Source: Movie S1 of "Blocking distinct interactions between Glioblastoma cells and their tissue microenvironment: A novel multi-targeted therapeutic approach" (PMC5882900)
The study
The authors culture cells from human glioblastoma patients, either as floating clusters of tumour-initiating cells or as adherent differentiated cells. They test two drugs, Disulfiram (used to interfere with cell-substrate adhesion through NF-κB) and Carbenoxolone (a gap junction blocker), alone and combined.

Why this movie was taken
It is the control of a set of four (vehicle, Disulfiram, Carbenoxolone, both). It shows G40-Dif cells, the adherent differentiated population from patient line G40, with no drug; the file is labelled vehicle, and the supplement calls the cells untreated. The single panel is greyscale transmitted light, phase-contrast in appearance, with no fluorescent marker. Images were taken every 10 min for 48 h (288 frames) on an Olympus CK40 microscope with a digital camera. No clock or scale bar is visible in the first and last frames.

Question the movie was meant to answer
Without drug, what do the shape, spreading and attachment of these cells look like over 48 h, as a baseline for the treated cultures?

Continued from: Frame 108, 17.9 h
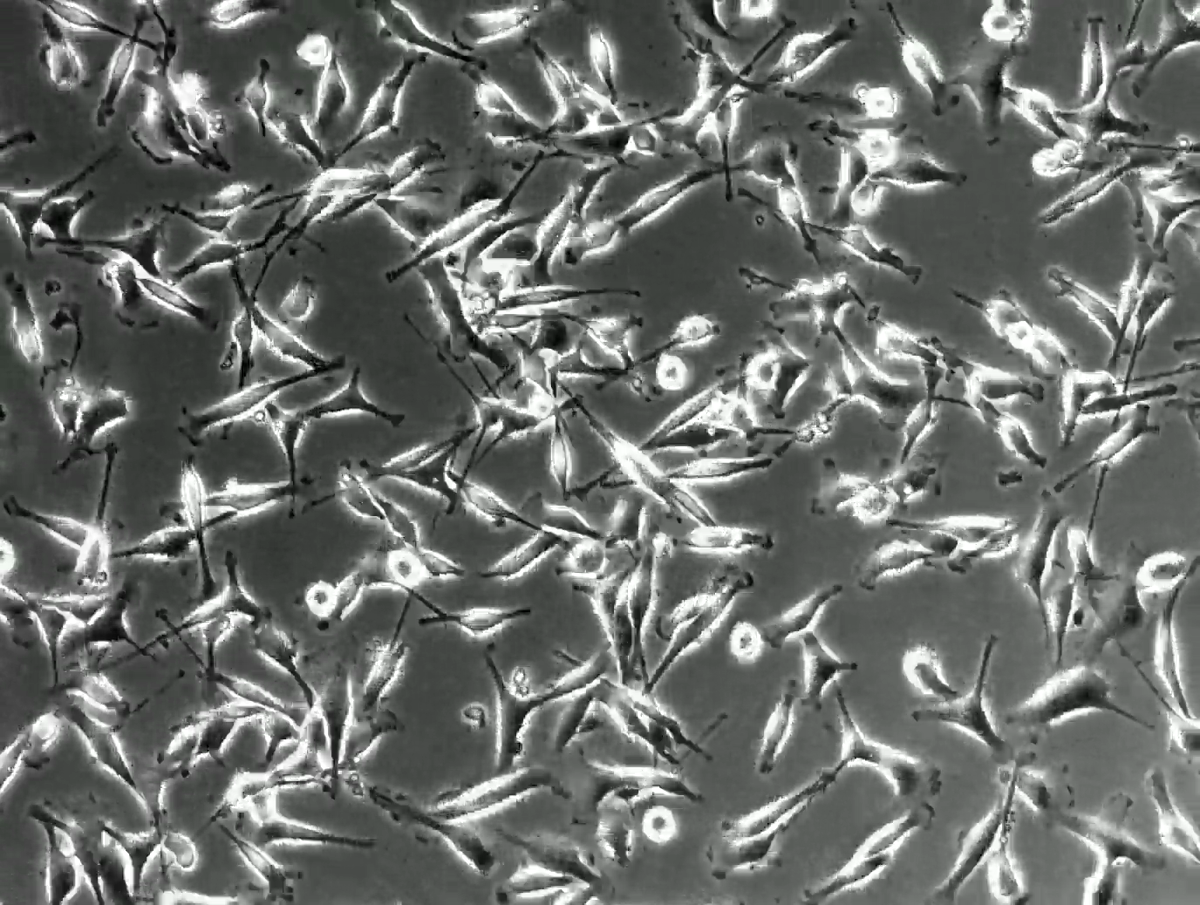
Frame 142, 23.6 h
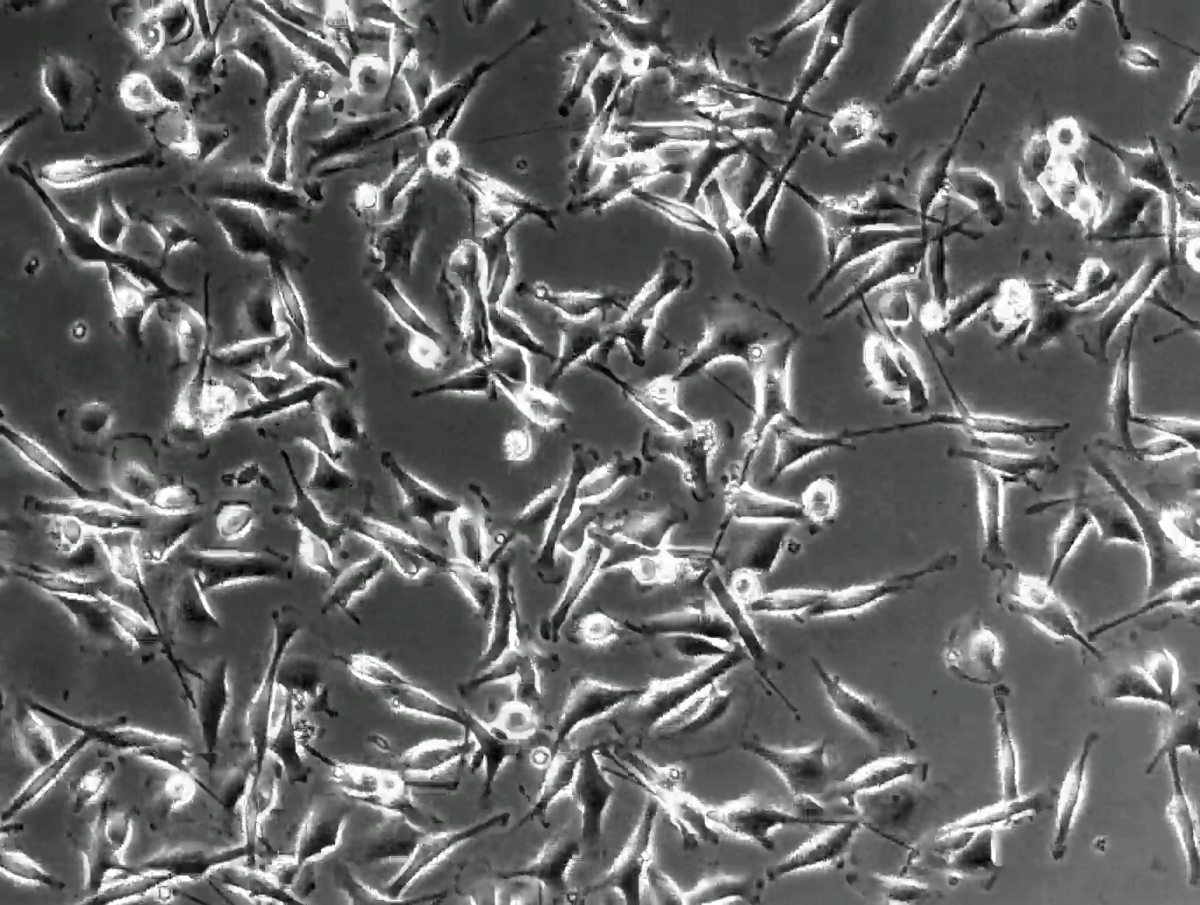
The culture goes through a second round of retraction and recovers again. Up to about 22 h most cells stay stretched as spindles, crawling and regrouping. From about 22.4 h many, especially in the left half and centre, become short or round, some with a thin, ruffled skirt of lamella around a bright body. That skirt suggests these cells are still attached and protruding in several directions, having lost front-rear polarity rather than grip. Rounding peaks near 22.6 h; by 23.2–23.4 h spindles and three-pointed cells dominate there again, although some round cells remain.

This resembles the episode at 8.7 h in its length, well under an hour, but it is more local. Brief contraction therefore recurs in untreated cells; a shared disturbance or partly synchronous cycling between shapes are both possible.

A few broad, thin sheets appear at lower right around 21.7–22.6 h and are scarce by 23.6 h, so strong spreading is also transient. A solitary round cell below centre, single from 17.6 to 18.4 h, looks paired at 18.6 h, a probable division. The small round body on the right, hidden among overlapping cells from about 18 h, is exposed again in the same place at 19.9–20.6 h and is still there at 21.7 h, so it has stayed round for most of the movie so far.

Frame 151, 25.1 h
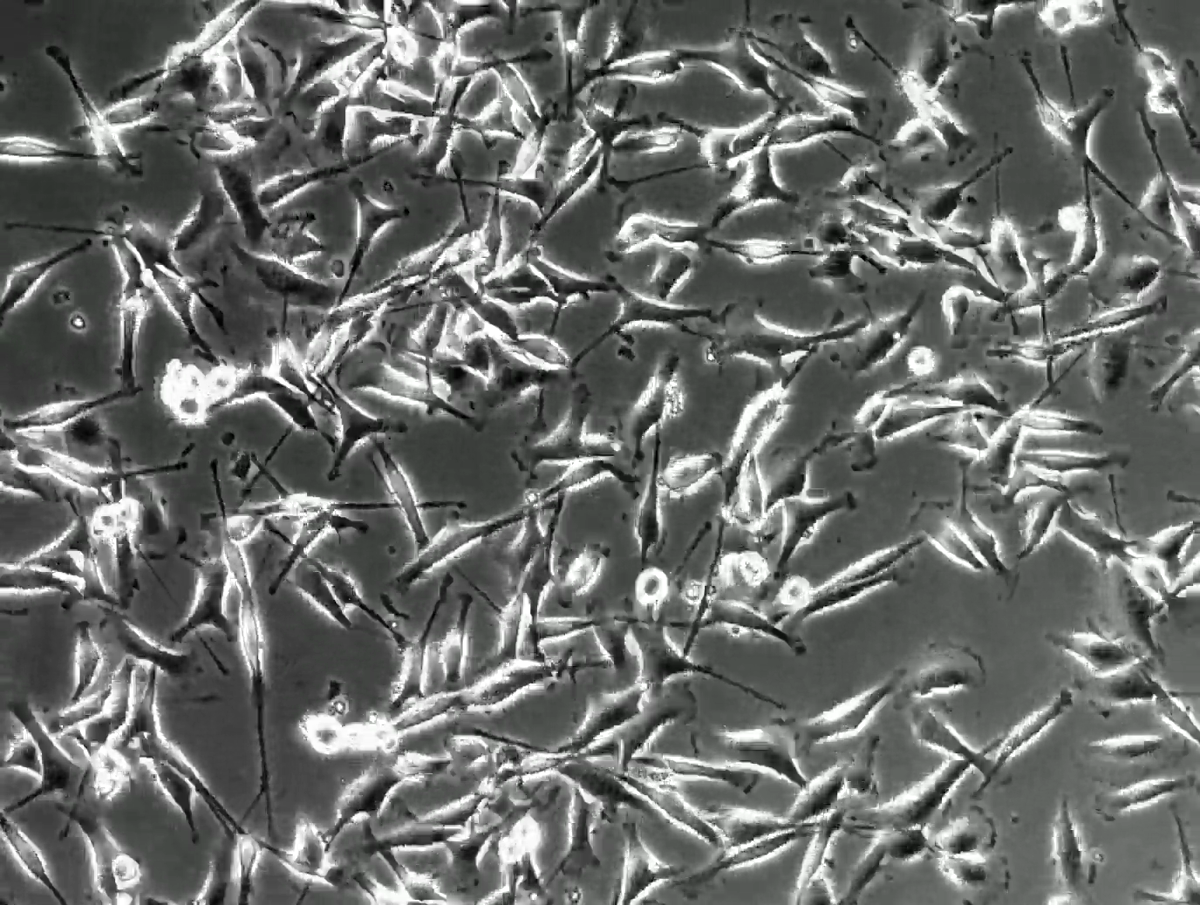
The culture keeps the polarity it has regained: by 25.1 h spindles and three-pointed cells with long, straight processes dominate everywhere, so most cells hold tension between opposite adhesions. One cell left of centre shows that rounding can reverse more than once: rounded at 23.7 h, it puts out a fan-like lamella by 23.9 h and a tail by 24.1 h, then appears rounded again at 24.3 h before it is lost among stretched neighbours. It gives no sign of dividing, so here round and spread are alternating shapes of an attached cell.

Elsewhere division is likely. Near the upper right edge, in fairly open space, a round cell is single at 24.6 and 24.8 h and a tight pair by 24.9–25.1 h, as expected of cytokinesis; respreading of both would strengthen this.

Cells also converge above centre, overlapping densely from about 24.4 h and then partly aligning. The remaining round cells are often clumped: on the left, two touching at 24.6 h become three or four by 25.1 h, through gathering or division.

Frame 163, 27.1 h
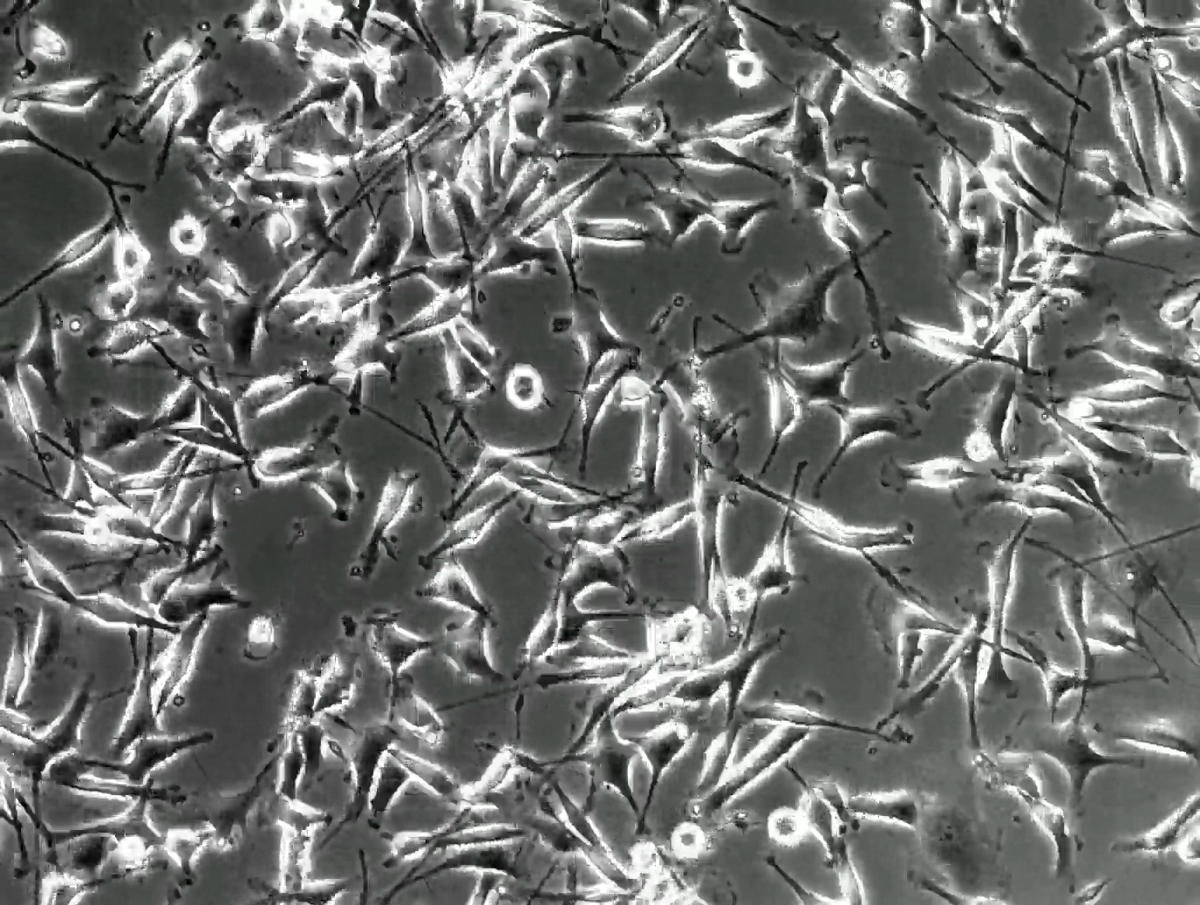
The culture keeps its regained polarity, with most cells still spindles or three-pointed, and its clumped cells recover as well. On the left, four touching round cells at 25.4 h are down to a few bright bodies by 25.8 h, and spread cells occupy the site by 26.8 h. The lower-left clump also loosens by about 26.1 h. Most of these cells probably regained adhesion, though some may have drifted off.

Division continues. In open substrate at the lower right, a round cell is single from 25.6 to 26.1 h, two touching cells at 26.3 h and two flattening cells by 26.4 h, which lie as spindles by 26.6–26.8 h: cytokinesis and reattachment within half an hour. The upper-right pair drifts to the edge of the field and is gone by 25.4 h, so its daughters cannot be followed. Right of centre, a long, bright-edged cell rounds briefly at 26.4 h and only spread cells lie there ten minutes later; no paired stage appears, so it may simply have rounded and respread.

Cells left of centre converge with processes radiating from one point at 25.8–26.1 h, then disperse by 26.4 h, so this contact was brief. By 27.1 h new isolated round cells appear, one where spindles lay 20 minutes earlier; mitotic entry or detachment could explain it.

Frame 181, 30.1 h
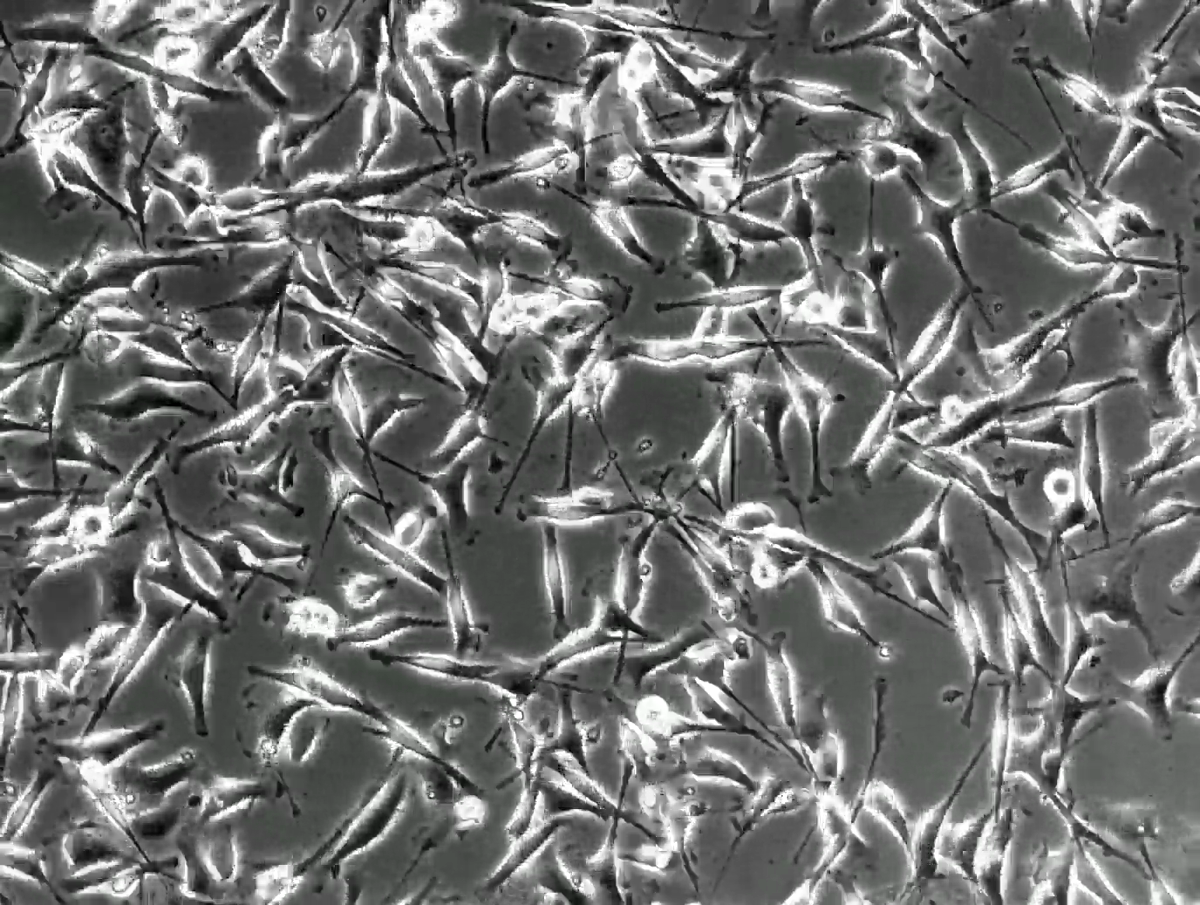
The culture probably passes through a cluster of divisions while its spindles keep crawling. On the left, two neighbouring round cells, each single at 27.6 h, both look paired at 28.1 h, and mostly stretched cells occupy the site by 28.6 h. Another round cell, left of centre, is single at 27.6 h and two-lobed at 28.1 h. Right of centre, a single round cell at 28.6 h appears paired at 29.1 h and is no longer rounded there by 29.6 h. These changes fit mitotic rounding, cytokinesis and quick reattachment, though half-hourly spacing leaves daughters untracked.

Clumping behaves differently. Several round cells bunch above centre by 28.1 h, stay clumped until 29.1 h and thin out by 29.6 h, with spindles around the site at 30.1 h. A far-left clump lasts from 28.6 to 29.6 h. Neighbours gathering, daughters or weak adhesion could each contribute.

By 30.1 h rounding has eased and spindles fill the dish more evenly, so these cells keep their adhesion and polarity.

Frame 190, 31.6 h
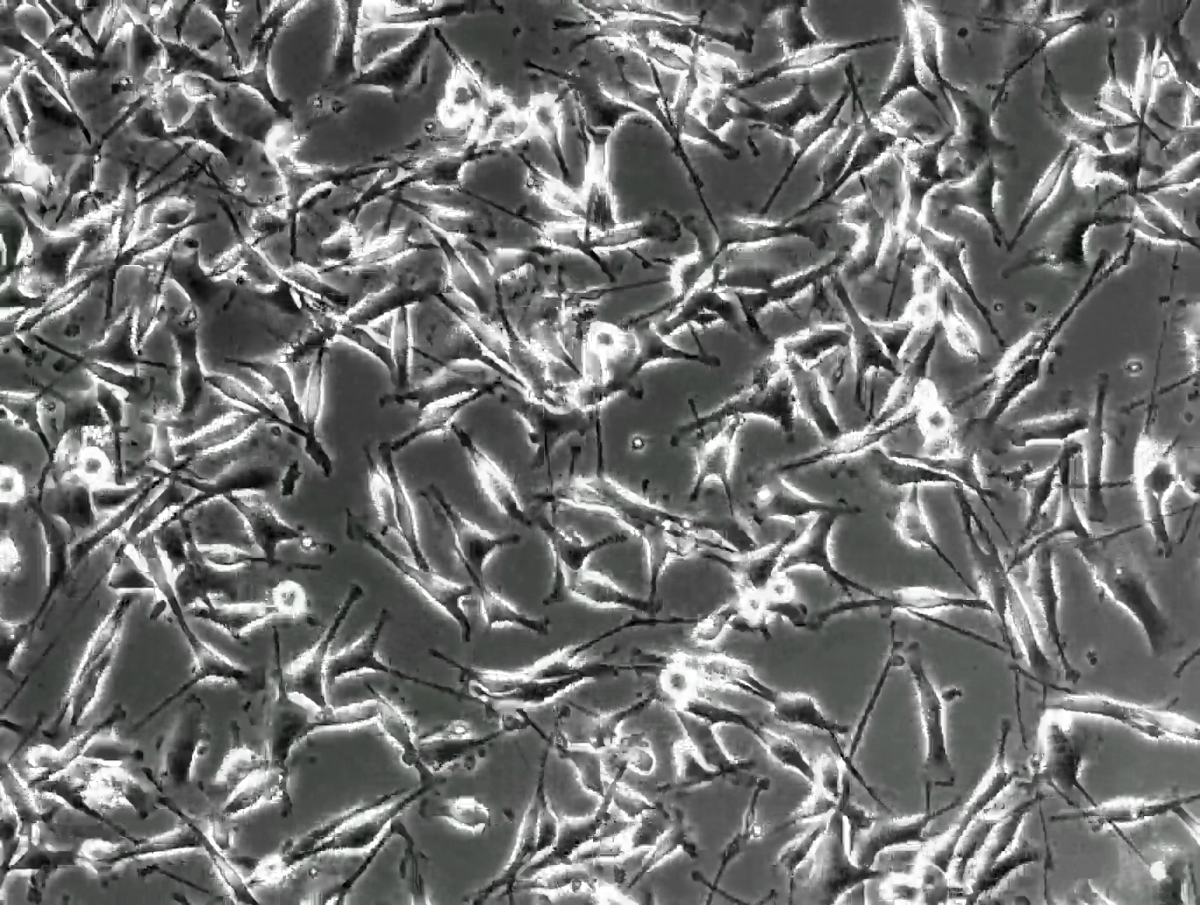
The culture keeps crawling and probably adds new cells by division. The clearest candidate lies above and right of centre: a round cell is single at 30.6 and 30.8 h, becomes a close pair at 31.1 h, still looks paired at 31.4 h, and is replaced by stretched cells by 31.6 h. This sequence fits cytokinesis, then reattachment within about half an hour. A second round cell, to the right, is single from 30.4 to 30.8 h and two-lobed by 31.4–31.6 h, but neighbours crowd it.

Gathering can mimic division. Two separate round cells near the top at 31.1 h give way to a tight clump by 31.4 h. Below centre, one round cell becomes three or four by 30.8 h, then only one remains clearly round by 31.4 h, so most probably respread or moved away.

Not every cell is travelling: a three-pointed cell right of centre holds nearly the same place throughout, broadening into an arch, probably because its adhesions persist while its body reshapes.

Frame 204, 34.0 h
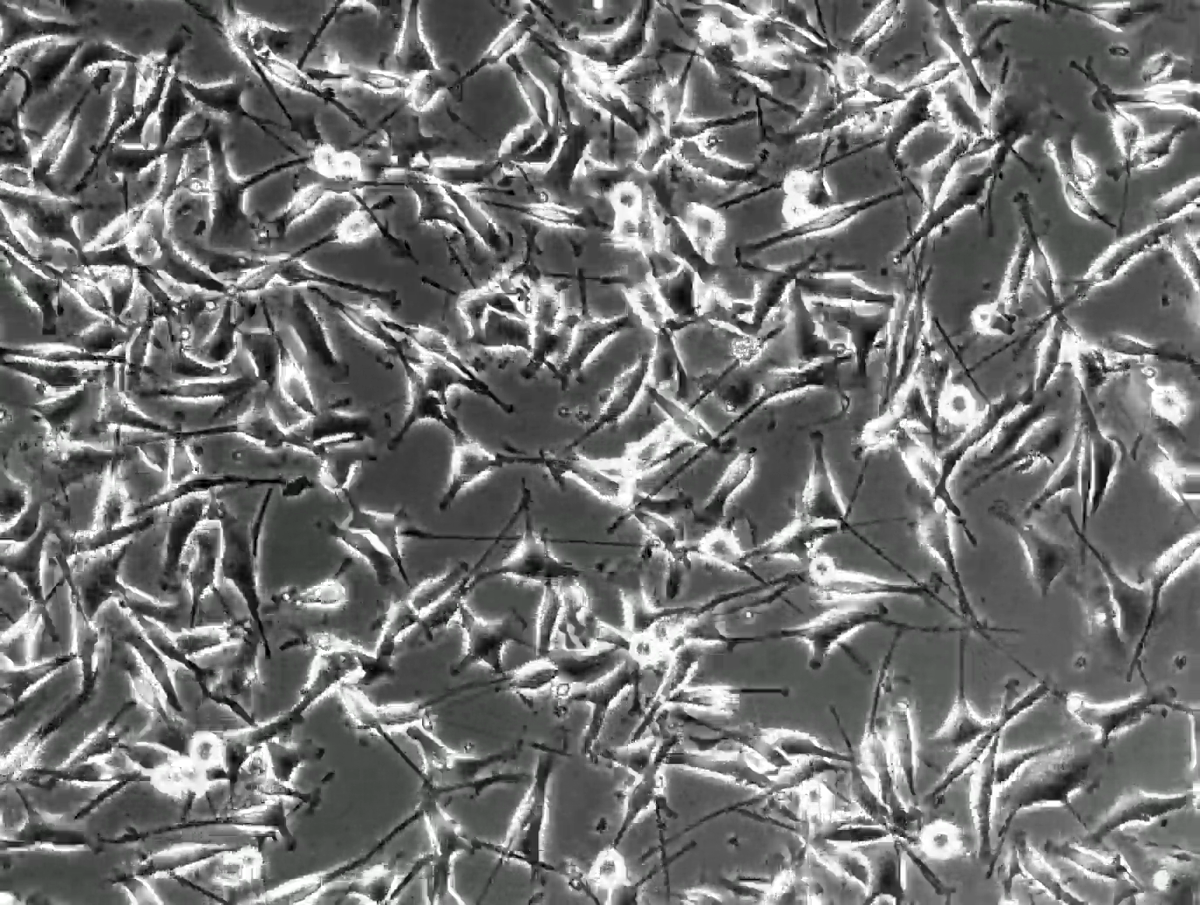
The untreated culture stays adherent and motile, and division probably continues. The strongest candidate lies in open space near the right edge: a round cell is single at 32.4 and 32.8 h, looks paired by 33.1 h, and no round cell remains there by 33.6 h. That order fits mitotic rounding, cytokinesis and rapid reattachment. Above and left of centre, another round cell, single at 32.8 and 33.1 h, looks paired at 33.6 h and is still paired at 34.0 h; its daughters, if that is what they are, have not respread.

The crowded right-hand candidate two-lobed at 31.4–31.6 h now looks weaker: a single round body still sits near that site at 34.0 h, so a neighbour or delayed mitosis is as likely.

The central cells disperse as spindles crawl away, widening the bare substrate. A thin, straight process spans this gap at 33.6–34.0 h, probably under tension. Just above it, a few cells have become short and curved by 34.0 h, a local retraction while spindles persist elsewhere.

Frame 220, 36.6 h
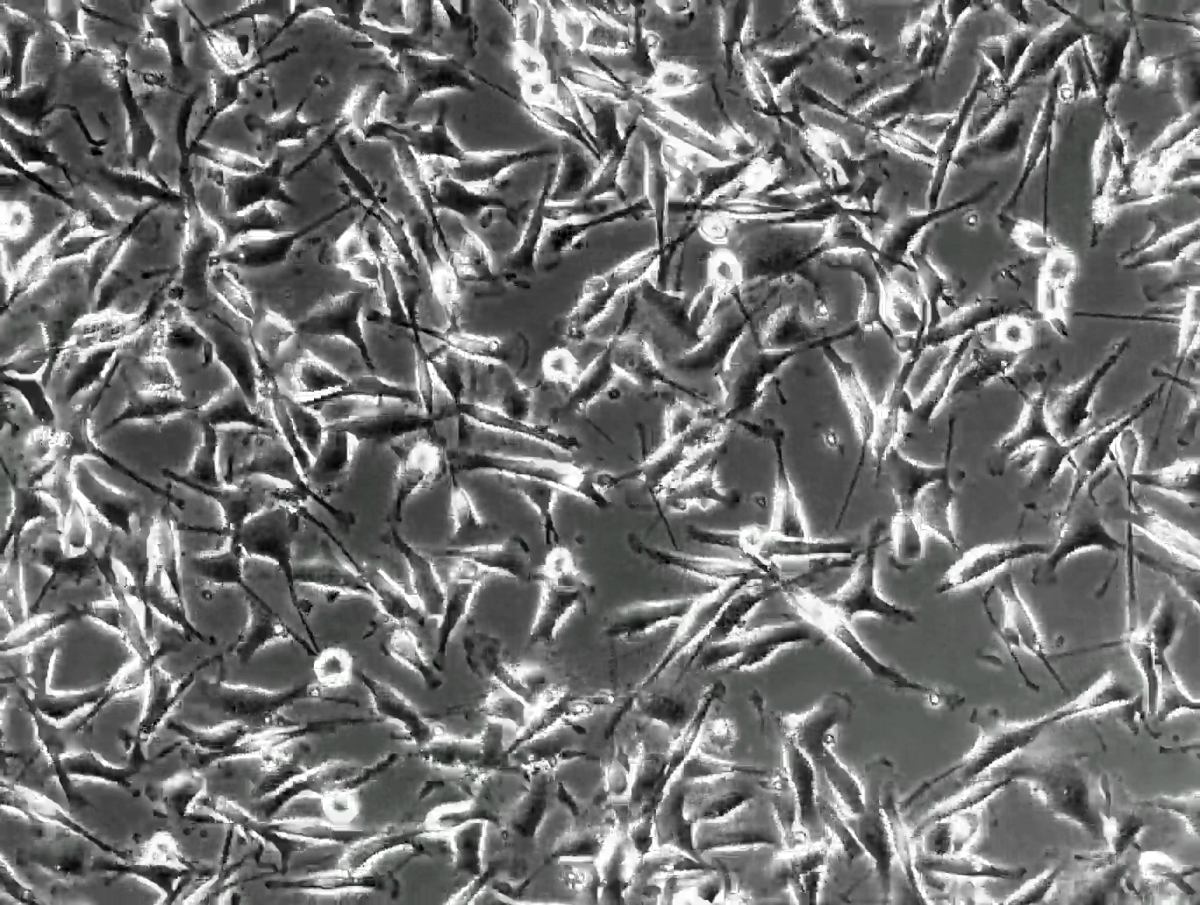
The culture keeps its grip while rounding rises modestly and then eases. Isolated round cells are commonest around 35.3 h, when spindles still dominate, so this is not another field-wide retraction. The local retraction above the central gap resolves: the short, curved cells are still bunched at 34.5 h, but have stretched out or left by 35.3 h. Two round cells appear there at 34.8 h, so some neighbours round up as others spread.

The pair above and left of centre is replaced by bright, stretched cells by 34.5 h, which strengthens the case for division. Left of centre, another round cell is single at 35.3 and 35.8 h and lobed at 36.1 h, but still bright and compact at 36.6 h, so cytokinesis is only possible.

The thin process across the gap fades and shortens by 34.8 h and is gone by 35.3 h, another temporary link, perhaps released under tension. By 36.6 h, spindles radiate from one contact point beside open substrate, while broader cells lie above centre.

